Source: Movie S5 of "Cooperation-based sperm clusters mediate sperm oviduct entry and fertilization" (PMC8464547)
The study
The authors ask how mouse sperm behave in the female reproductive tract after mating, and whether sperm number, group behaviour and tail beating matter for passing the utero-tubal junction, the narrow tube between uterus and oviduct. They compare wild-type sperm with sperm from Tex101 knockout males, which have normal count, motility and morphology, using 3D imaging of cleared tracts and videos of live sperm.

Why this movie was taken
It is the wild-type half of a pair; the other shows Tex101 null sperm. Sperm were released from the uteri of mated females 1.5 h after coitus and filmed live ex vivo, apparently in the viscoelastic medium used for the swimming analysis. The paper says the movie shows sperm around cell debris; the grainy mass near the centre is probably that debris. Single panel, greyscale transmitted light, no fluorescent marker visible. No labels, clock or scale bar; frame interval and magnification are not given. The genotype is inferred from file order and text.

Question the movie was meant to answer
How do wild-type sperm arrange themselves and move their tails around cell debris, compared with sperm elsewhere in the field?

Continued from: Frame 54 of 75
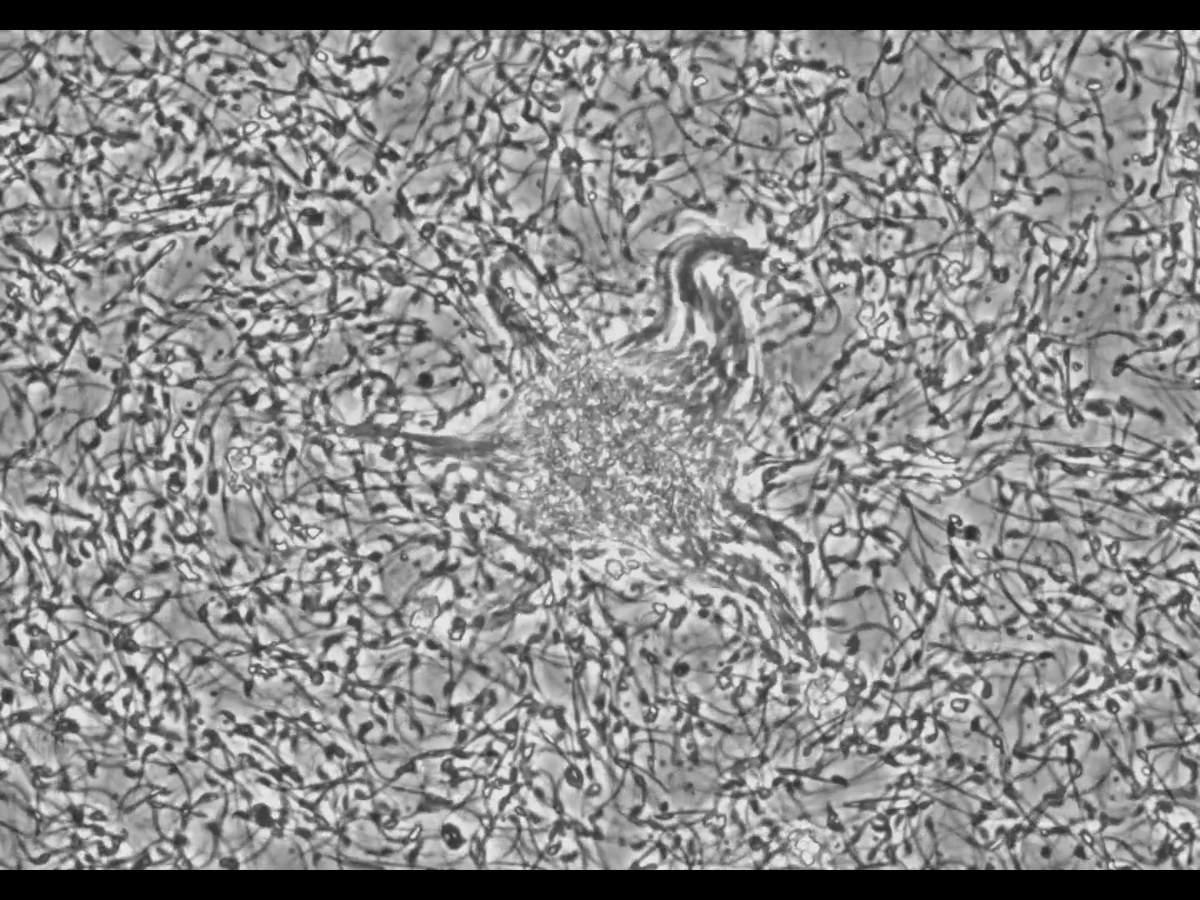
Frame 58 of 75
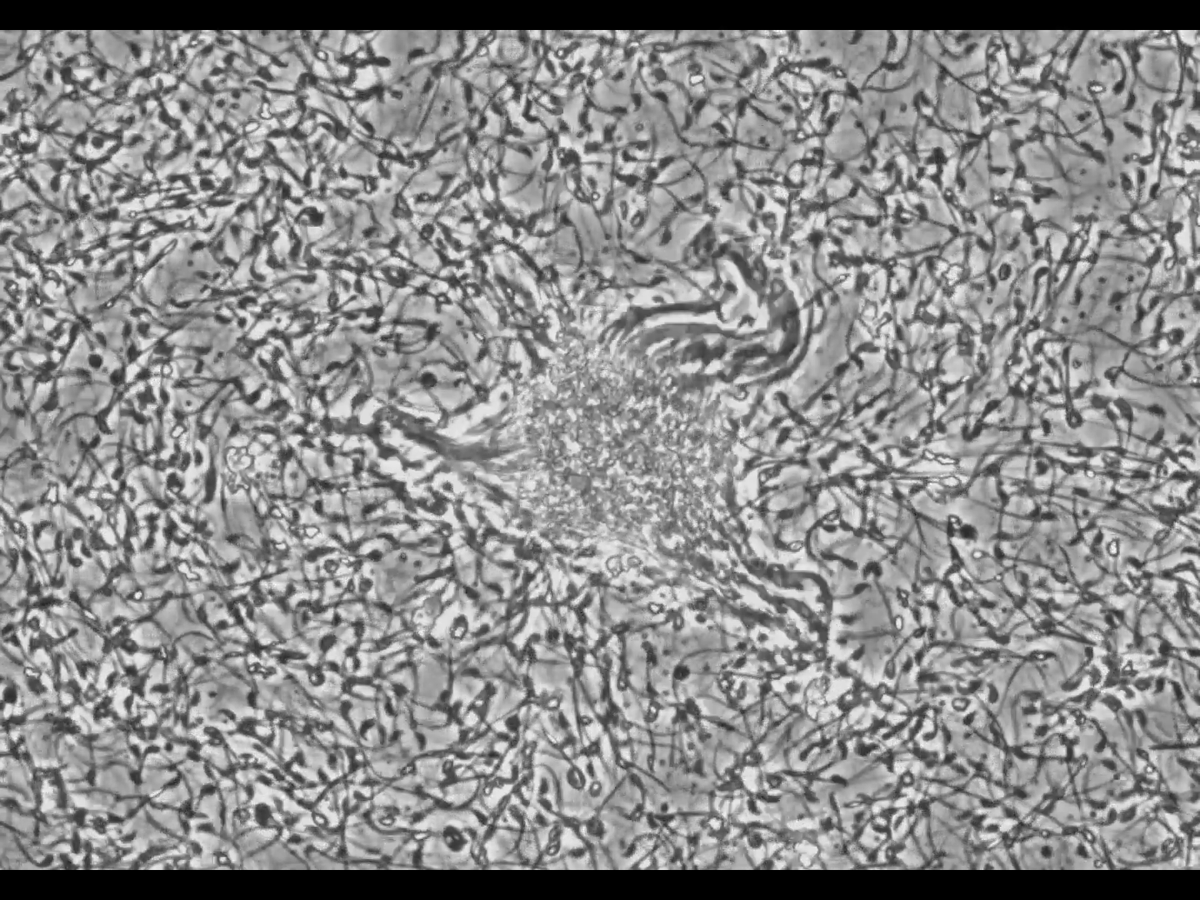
The upper-right sperm bundle begins the opposite stroke again, about 13 frames after its match near frame 46, allowing for a frame that seems to be missing just before frame 58. While its outer hook tightens and shrinks toward the free ends, flagella nearer the debris swing down into layered strands along the upper edge, then turn sharply outward into a dense crescent. Renewed bending near the base fits continuing dynein activity, with close packing or fluid coupling probably keeping the layers together.

The upright strand at the right corner moves outward and becomes the crescent's rising limb, joined to tails from farther back. Frame 54 therefore overstated the evidence for separate rooting there, although the layers still leave the debris at staggered points.

The left bundle sags near the mass and lifts farther out, while the lower-right flagella sharpen their terminal bend. At the upper-left corner, the hook opens and the tails loosen, as expected if this smaller group beats too. The debris stays put, and sperm farther away remain disordered.

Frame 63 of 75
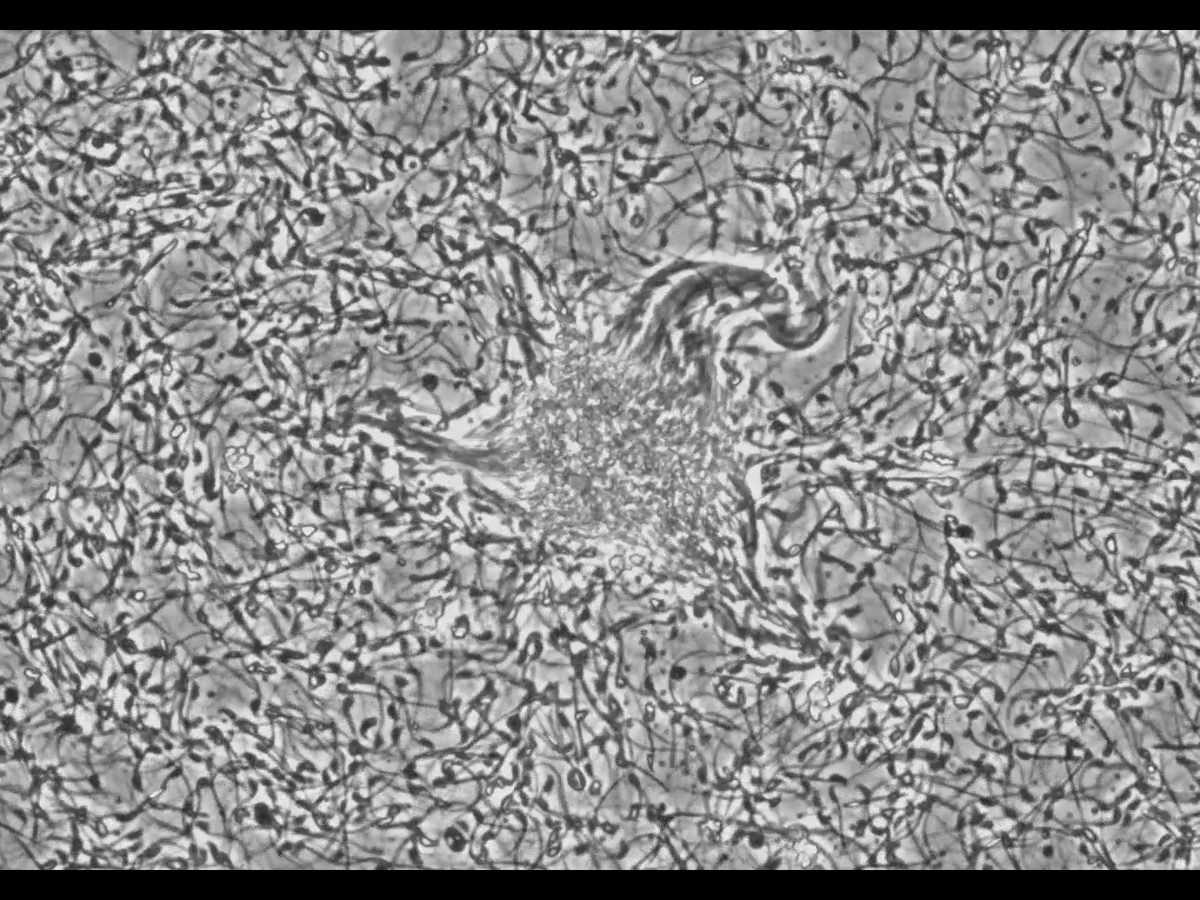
The upper-right sperm bundle makes its return swing again, about 13 frames after its match at frame 50. Flagella packed along the debris's upper edge lift into nested arches, while the crescent ahead of them travels outward and tightens into a smaller curl. The crescent becomes continuous with the outer end of the arches, so these tails carry two opposite bends of one wave. Shorter tails on the right corner now stand nearly upright beneath them, visibly based there, which supports spread-out attachment: such tails probably join the beat of those rooted farther back through contact or fluid coupling.

The lower-right flagella lose most of their terminal bend and straighten, while a short strand gathers along the debris's right edge as the start of a new outward bow. This phase was last seen near frame 44, about 19 frames earlier, so the group keeps its slower beat. At the upper-left corner, tails pack into darker, steeper strands again, supporting a repeating beat in this smaller group. The left bundle merely levels its sag. The debris stays fixed, and sperm farther away remain disordered.

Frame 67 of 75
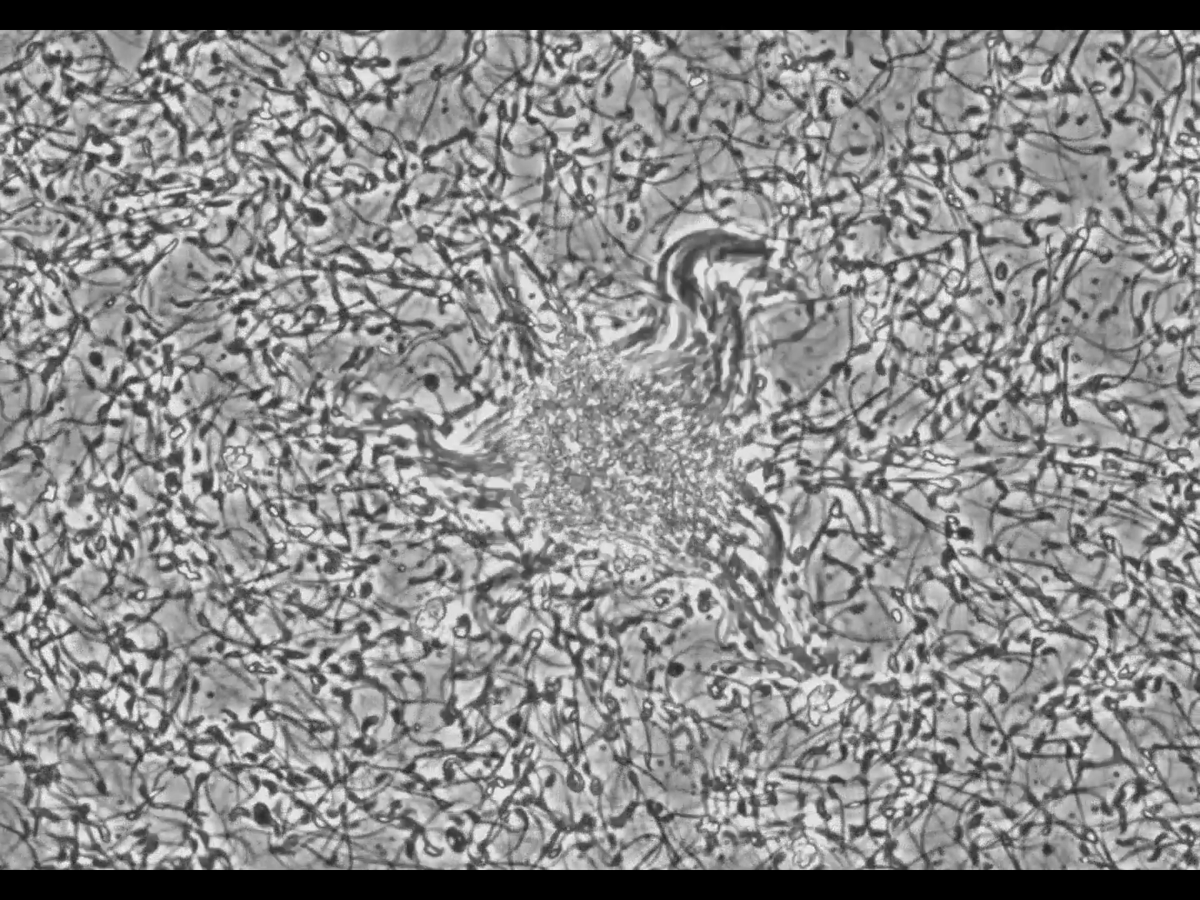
The upper-right sperm bundle finishes its return swing and begins the opposite stroke. The old curl runs off the free ends within about two frames, the arches close into a steep, dense hook, and by frame 67 the flagella nearest the debris turn down along its upper edge, making an S. This fits another renewal of dynein-driven bending at the base while the earlier wave is still travelling outward.

Tails on the right corner stay rooted there, but change from nearly upright to bowed outward, in the same direction as the new basal bend beside them. Separately based tails therefore appear to switch bend together, probably through contact or fluid coupling.

The lower-right bow sharpens and leaves a gap behind it, as near frame 49, about 18 frames earlier. The left bundle bends into a deeper trough with a steeply rising outer part. The matching extreme of its previous beat, about 17 frames earlier, was much shallower, so this group probably keeps a rhythm while its swing varies in size. The debris and surrounding sperm change little.

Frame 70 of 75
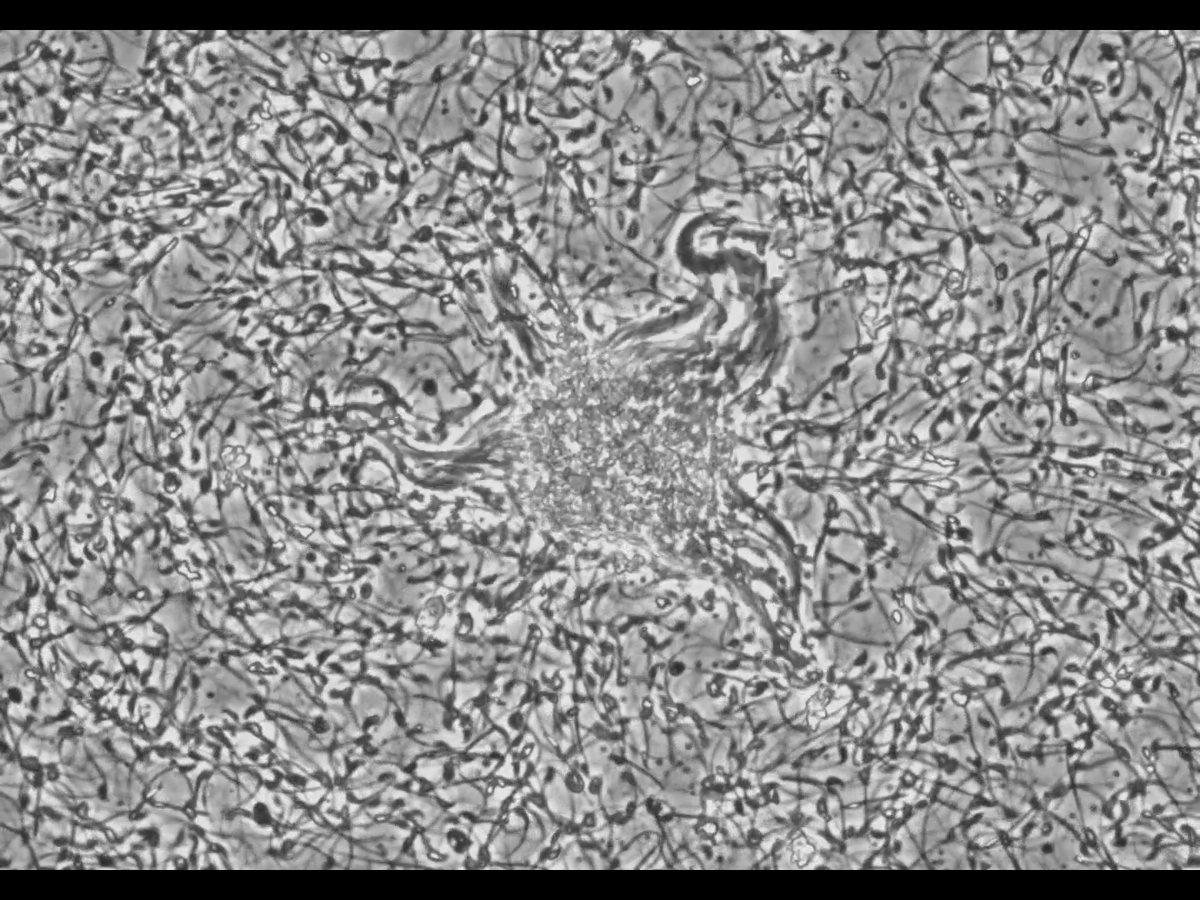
The upper-right sperm bundle drives the opposite stroke forward, much as near frames 56 to 58. Its hook tightens toward the free ends while flagella along the debris's upper edge sweep down into flatter, layered strands. Tails on the right corner bow farther outward and meet those strands beneath the hook, although a gap still separates the two sets near their bases. This supports spread-out attachment, with separately based tails joining one wave where they crowd together, probably through contact or fluid coupling as dynein renews the bend below.

In the left bundle, tails gather into a dense trough at the mass and the outer part arches over into a loose hook, as its enlarged basal bend moves outward. This group therefore still sends waves from base to tip, though its swing varies in size from beat to beat. The lower-right bow moves outward and thins, leaving looser strands behind. The debris stays fixed, and sperm farther away remain disordered.

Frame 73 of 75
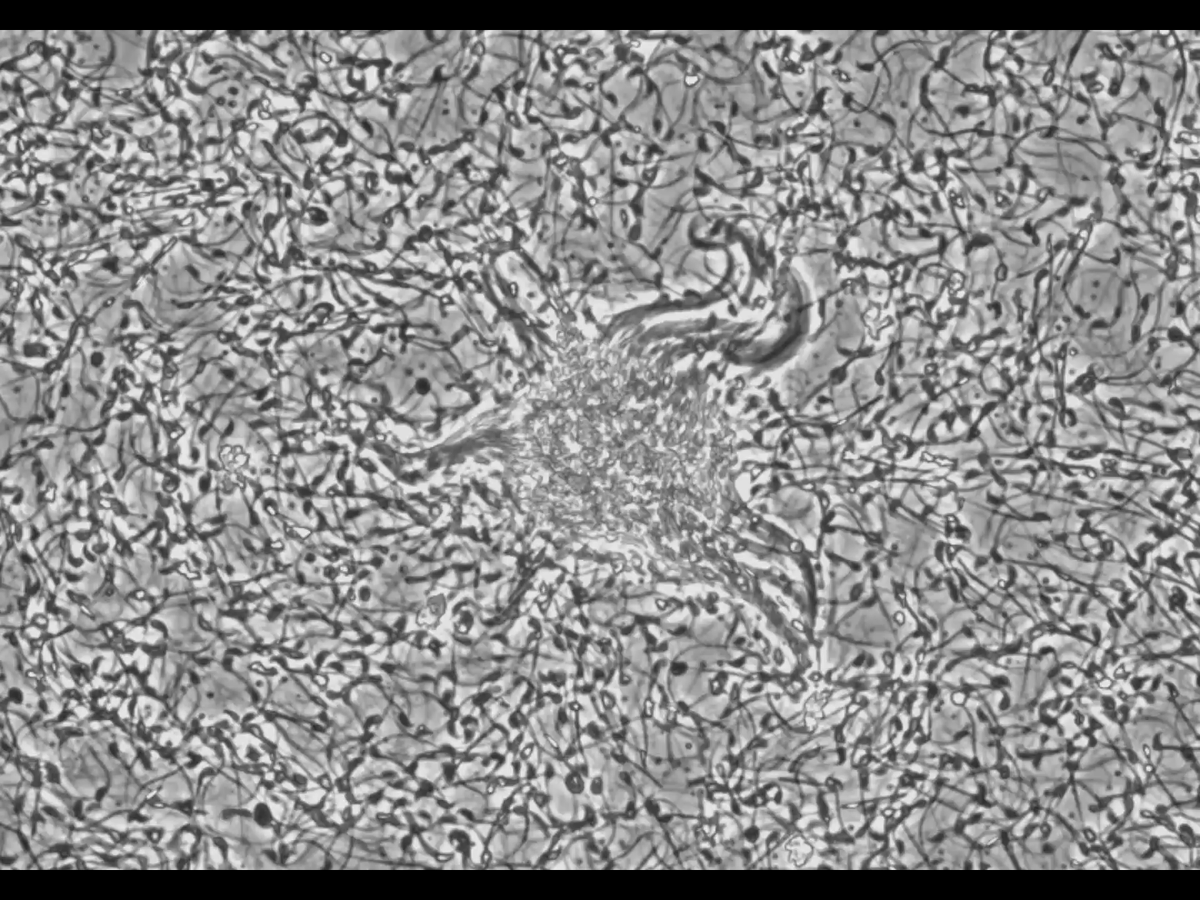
The upper-right sperm bundle completes the sweep of its opposite stroke, about 14 frames after its match near frame 59. The old hook thins toward the free ends, while flagella flatten along the debris's upper edge and turn sharply into a dense crescent. Tails bowed from the right corner sweep outward into this crescent, whose lower side lifts clear of the corner. A strand rooted farther back stays separated from it by a gap yet bends the same way, forming nested S-shapes. Tails with staggered bases therefore share a wave without being fused, probably through fluid coupling and intermittent contact as dynein keeps renewing the beat.

The left bundle reverses its basal curve: the trough rises, its loose outer hook disappears, and fibres gather into a narrower strand sloping away from the mass. At the upper-left corner, the outer end hooks again, as near frame 54, supporting a repeating beat there. The lower-right bow shifts only slightly outward. The debris and distant, disordered sperm change little.

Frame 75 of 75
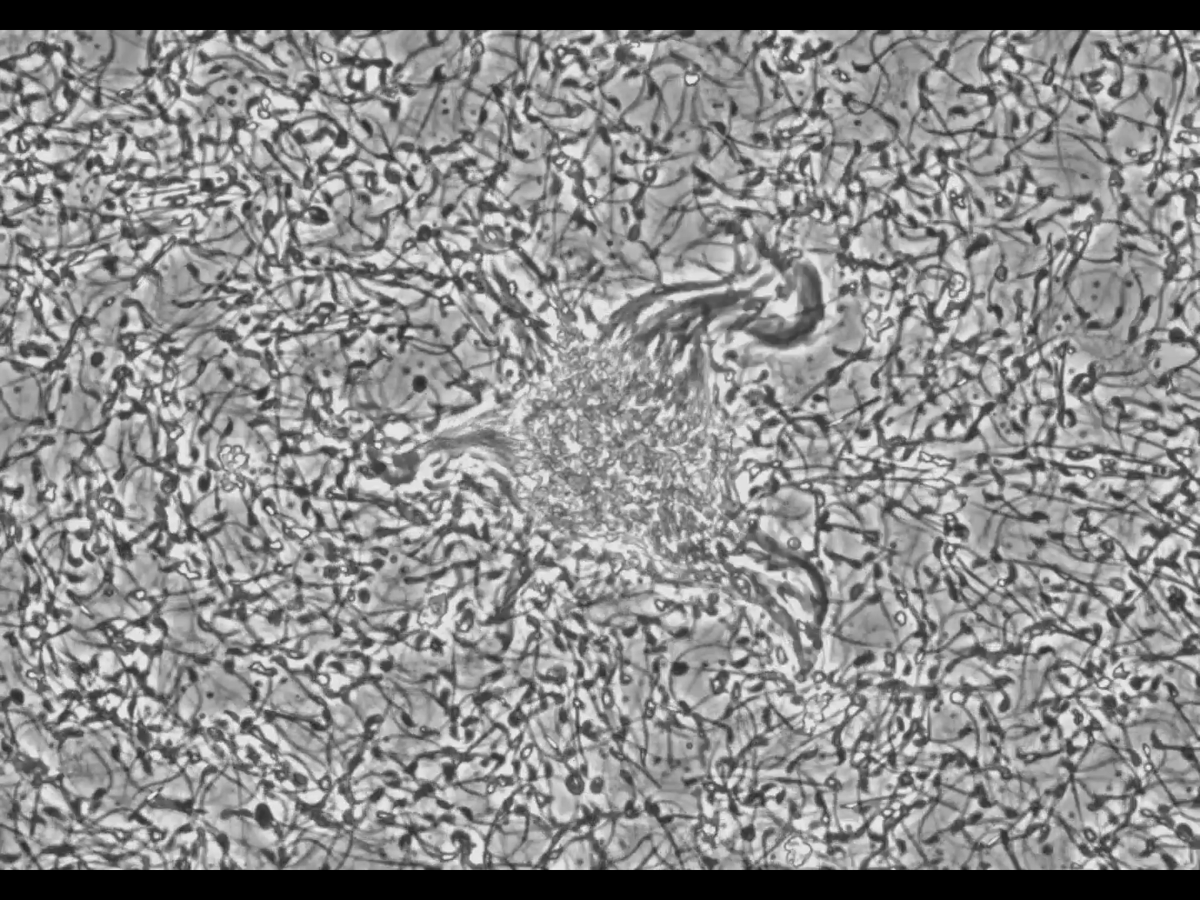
The upper-right sperm bundle ends the movie starting another return swing, as near frames 48 and 60. Flagella lift from the debris's upper edge into layered arches while the crescent moves outward and its older terminal hook fades. Tails on the right corner rise again beneath the arches, visibly based there, so staggered attachment still fits best, with dynein renewing bends near the bases and contact or fluid coupling aligning the outer parts.

The left bundle levels near the mass and curls into a dense hook at its outer end, with short arched fibres below. The lower-right bow sharpens and pulls away from the strands behind it, and the upper-left hook opens.

Wild-type sperm here thus form several locally synchronized, repeatedly beating groups, each with its own rate, around a nearly stationary mass, while sperm elsewhere remain disordered. The mass probably organizes them by holding heads close together, though the heads are not resolved. This movie does not test whether such beating helps passage through the utero-tubal junction.

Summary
Each sperm swims by dynein-driven sliding in its axoneme, which sends bends from head to tail tip. Here, flagella project from a nearly stationary mass, probably debris holding their heads, and beat in local groups. At frame 1 they already form curved bundles. The upper-right bundle sends a bend outward into a hook (frames 9–13), forms the opposite bend near the mass (frame 17), then swings back (frames 21–25). This cycle takes about 15–16 frames at first and 13–14 later, repeating about five times by frame 75, so beating is sustained. The lower-right bundle also repeats, but more slowly, about every 19 frames; the left takes about 16–17, and a smaller upper-left group probably about 20. In all four, bending reaches the outer tails later than the base. Tails with staggered bases fan apart near the mass yet share bends farther out, so they are coupled without being fused, probably by contact and viscoelastic fluid. The left bundle's swing shrinks after about frame 32 and grows again by about frame 66. Distant sperm stay disordered. Real time is unknown because the frame interval is not given; frames 11–12 and 61–62 look duplicated, and single frames seem to be missing before frames 5, 32 and 58.

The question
The movie answers this partly. Around the mass, sperm presumed to be wild-type align their tails into several bundles that bend together within each group (frames 1, 21, 40, 58 and 75), and the upper-right bundle repeats its stroke (compare 13 with 28, and 50 with 63). Different groups run at different rates, so synchrony is local rather than shared around the mass. Elsewhere, tails cross at many angles, with short local alignments but no comparable large, synchronized bundles, and many heads shift little. In live mouse uterus, aligned sperm clusters have also been seen to beat in synchrony [PMC11584178]. The arrangement is therefore clear, but individual beats, head attachment and real frequency are not resolved. One mass in one field cannot show that debris causes synchrony, and neither the Tex101 comparison nor tubal passage is tested here.

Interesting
First, tails within a bundle share one rhythm, while neighbouring bundles on the same mass do not: the upper-right group completes about four beats while the lower-right completes three. Coupling probably falls off steeply with distance; paired Volvox flagella lock when close and drift when far apart [PMC4113993]. I am confident that these two rates differ, less so of the cause. Calibrated recordings while bundles are brought closer or trimmed would test it.

Second, tails rooted at separate points merge into one wave farther out (frames 63–73). Crowding may be enough to synchronize flagella without a shared base. I am fairly confident of the convergence, less so of its cause; sparse labelling of heads and tails, with fluid viscosity and elasticity varied, could separate contact from fluid coupling.

Third, the left bundle's swing weakens in mid-movie (about frames 40–60) and then recovers, with little change in rhythm, while the upper-right keeps its full stroke. Tails may have fallen out of phase within the bundle, attachments may have shifted, or tails may have left the focal plane. Confidence is low; fast 3D imaging with sparsely labelled tails could distinguish these.

